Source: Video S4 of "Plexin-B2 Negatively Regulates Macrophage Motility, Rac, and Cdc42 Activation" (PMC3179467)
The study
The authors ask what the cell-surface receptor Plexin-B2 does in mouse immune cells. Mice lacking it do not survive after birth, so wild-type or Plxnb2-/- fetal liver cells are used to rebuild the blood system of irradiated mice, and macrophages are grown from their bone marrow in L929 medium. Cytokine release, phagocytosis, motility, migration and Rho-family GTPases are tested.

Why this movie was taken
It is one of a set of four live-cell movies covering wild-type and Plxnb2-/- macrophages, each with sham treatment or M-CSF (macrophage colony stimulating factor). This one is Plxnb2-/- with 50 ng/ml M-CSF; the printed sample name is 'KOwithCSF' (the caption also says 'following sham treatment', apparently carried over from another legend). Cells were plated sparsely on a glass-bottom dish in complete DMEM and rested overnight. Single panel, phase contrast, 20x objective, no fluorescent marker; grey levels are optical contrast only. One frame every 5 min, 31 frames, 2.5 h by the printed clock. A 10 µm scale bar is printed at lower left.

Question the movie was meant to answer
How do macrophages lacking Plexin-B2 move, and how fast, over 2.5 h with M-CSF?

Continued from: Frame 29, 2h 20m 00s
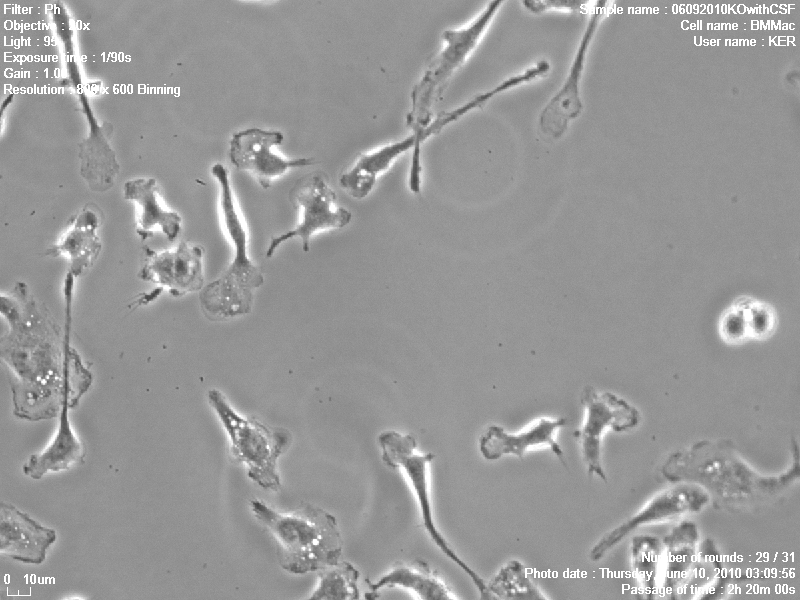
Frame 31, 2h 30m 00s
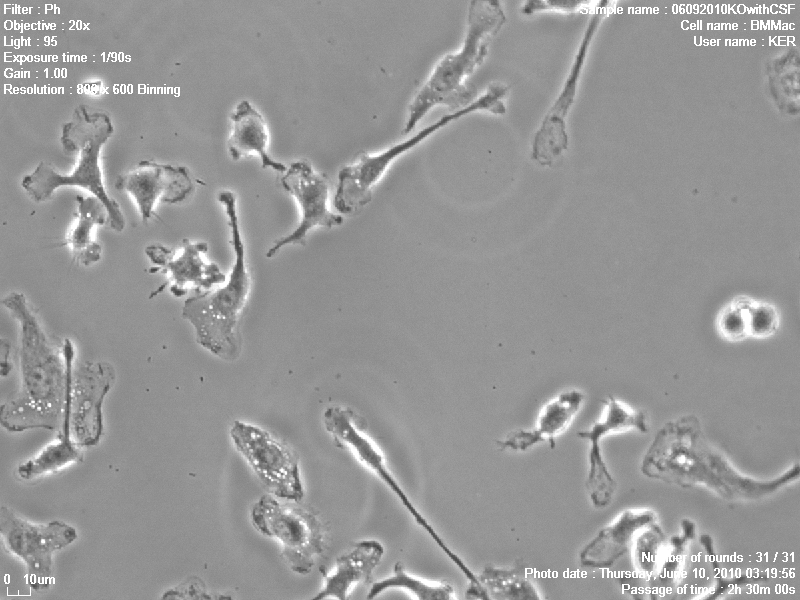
Tail release and front switching continue to the end. At upper left, another cell, newly crawled in from the edge, recoils its long tail at least 35 µm by 2:25, and its compacted front touches a neighbour. By 2:30 that front has thinned and two fans have opened on other sides, while the neighbour's lamella also faces away. This fits contact repulsion, though tail release alone could reset polarity. The cell whose tug-of-war ended keeps its single lower fan.

At lower right, the left cell's lamella faces its neighbour again by 2:25, weakening the case for lasting repulsion there.

The left-hand spindle's long-anchored tail retracts about 20 µm by 2:25, then more slowly, with little body travel. The bottom-centre cell's front advances about 2.5 µm/min while its tail holds, stretching it to nearly 100 µm.

The daughters stay round and paired, so respreading has not begun. Across the movie, these Plexin-B2-deficient cells often push fronts at 2–4 µm/min, but unstable polarity and held tails limit net travel; judging Plexin-B2's contribution needs the wild-type movies.

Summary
These macrophages crawl by pushing out a lamella, probably through Rac-driven actin assembly, and pulling in the rear, probably through RhoA and myosin II. Without Plexin-B2 and with M-CSF, both halves of this cycle work, but they often fall out of step. Held tails stretch cells into spindles until adhesion gives way. The longest cell began with a pad at each end (0:00), opened a third front by 0:45, then lost its old anchor at 0:55. It moved as a unit until 1:05, re-anchored, released again by 1:25, split its front by 1:35, and after another release crossed a neighbour's tail by 2:00. The left-hand spindle stayed nearly stationary for over an hour, shifted its fan to the lower end from about 1:05, and moved its body there at 1:25–1:50. Many cells split their fronts or switched ends, and one upper-left cell was still doing so at 2:30. A rounded cell rode on a crawling macrophage until 1:40, then spread by itself. The isolated round cell ruffled without travelling, rounded from 1:55 and became two daughters by 2:15. Vacuoles in one macrophage swelled by 2:00, then dwindled by 2:10.

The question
The movie answers this partly. Plexin-B2-deficient macrophages crawl as polarised but unstable cells. Active fronts typically advance 2–4 µm/min, with brief faster surges, and released tails recoil at 12 µm/min or more. The fastest clear whole-cell travel was about 35 µm in 10 min (0:55–1:05). The macrophage with the rider covered about 105 µm net in 95 min (about 1.1 µm/min). Other cells stretched or stayed put, so net speed is lower than front speed and varies widely. Frames at 0:45 and 1:15 show competing fronts and a trailing tail; 2:30 shows front switching and stretching. These rates come from selected cells, some cells leave the field, and 5-min sampling blurs fast events. In the companion fields, about 55–60% of the cells' footprint changed over 30 min in both mutant movies, with or without M-CSF, against about 30–40% in both wild-type movies. That suggests Plexin-B2 normally restrains shape change and movement, and that M-CSF adds little here, but it rests on one field per condition.

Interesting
1. Tail release seems to gate travel. Anchored rears stretched, then recoiled (0:55, 1:25, 2:10), and bodies often moved as tails let go, but not always. Macrophages lacking RhoA and RhoB retract tails poorly (PMC4848558), so RhoA activity or rear adhesion turnover may limit speed. I am fairly confident of the pattern, not of a Plexin-B2 role. Image paxillin and a RhoA sensor, inhibit ROCK or calpain, and compare with wild type.

2. Contact responses are mixed. Cells crossed neighbours without recoil (0:35, 0:45, 2:10), yet some fronts turned away after touching (2:30). Plexin-B1 drives contact repulsion in osteoblasts (PMC5482063), so repulsion might be partly lost here, or might depend on which part is touched. My confidence is low; score collisions blind in both genotypes against spontaneous turning.

3. The dividing cell barely translocated beforehand, and a refractile sphere clung to its edge from 0:00 and stayed outside through cleavage. Division itself is near certain; low motility might reflect cell-cycle stage, and the sphere might be a dying cell or debris too large or too firmly held to engulf. Track many cells with a FUCCI cell-cycle reporter, and label membranes and dead cells to identify the sphere.

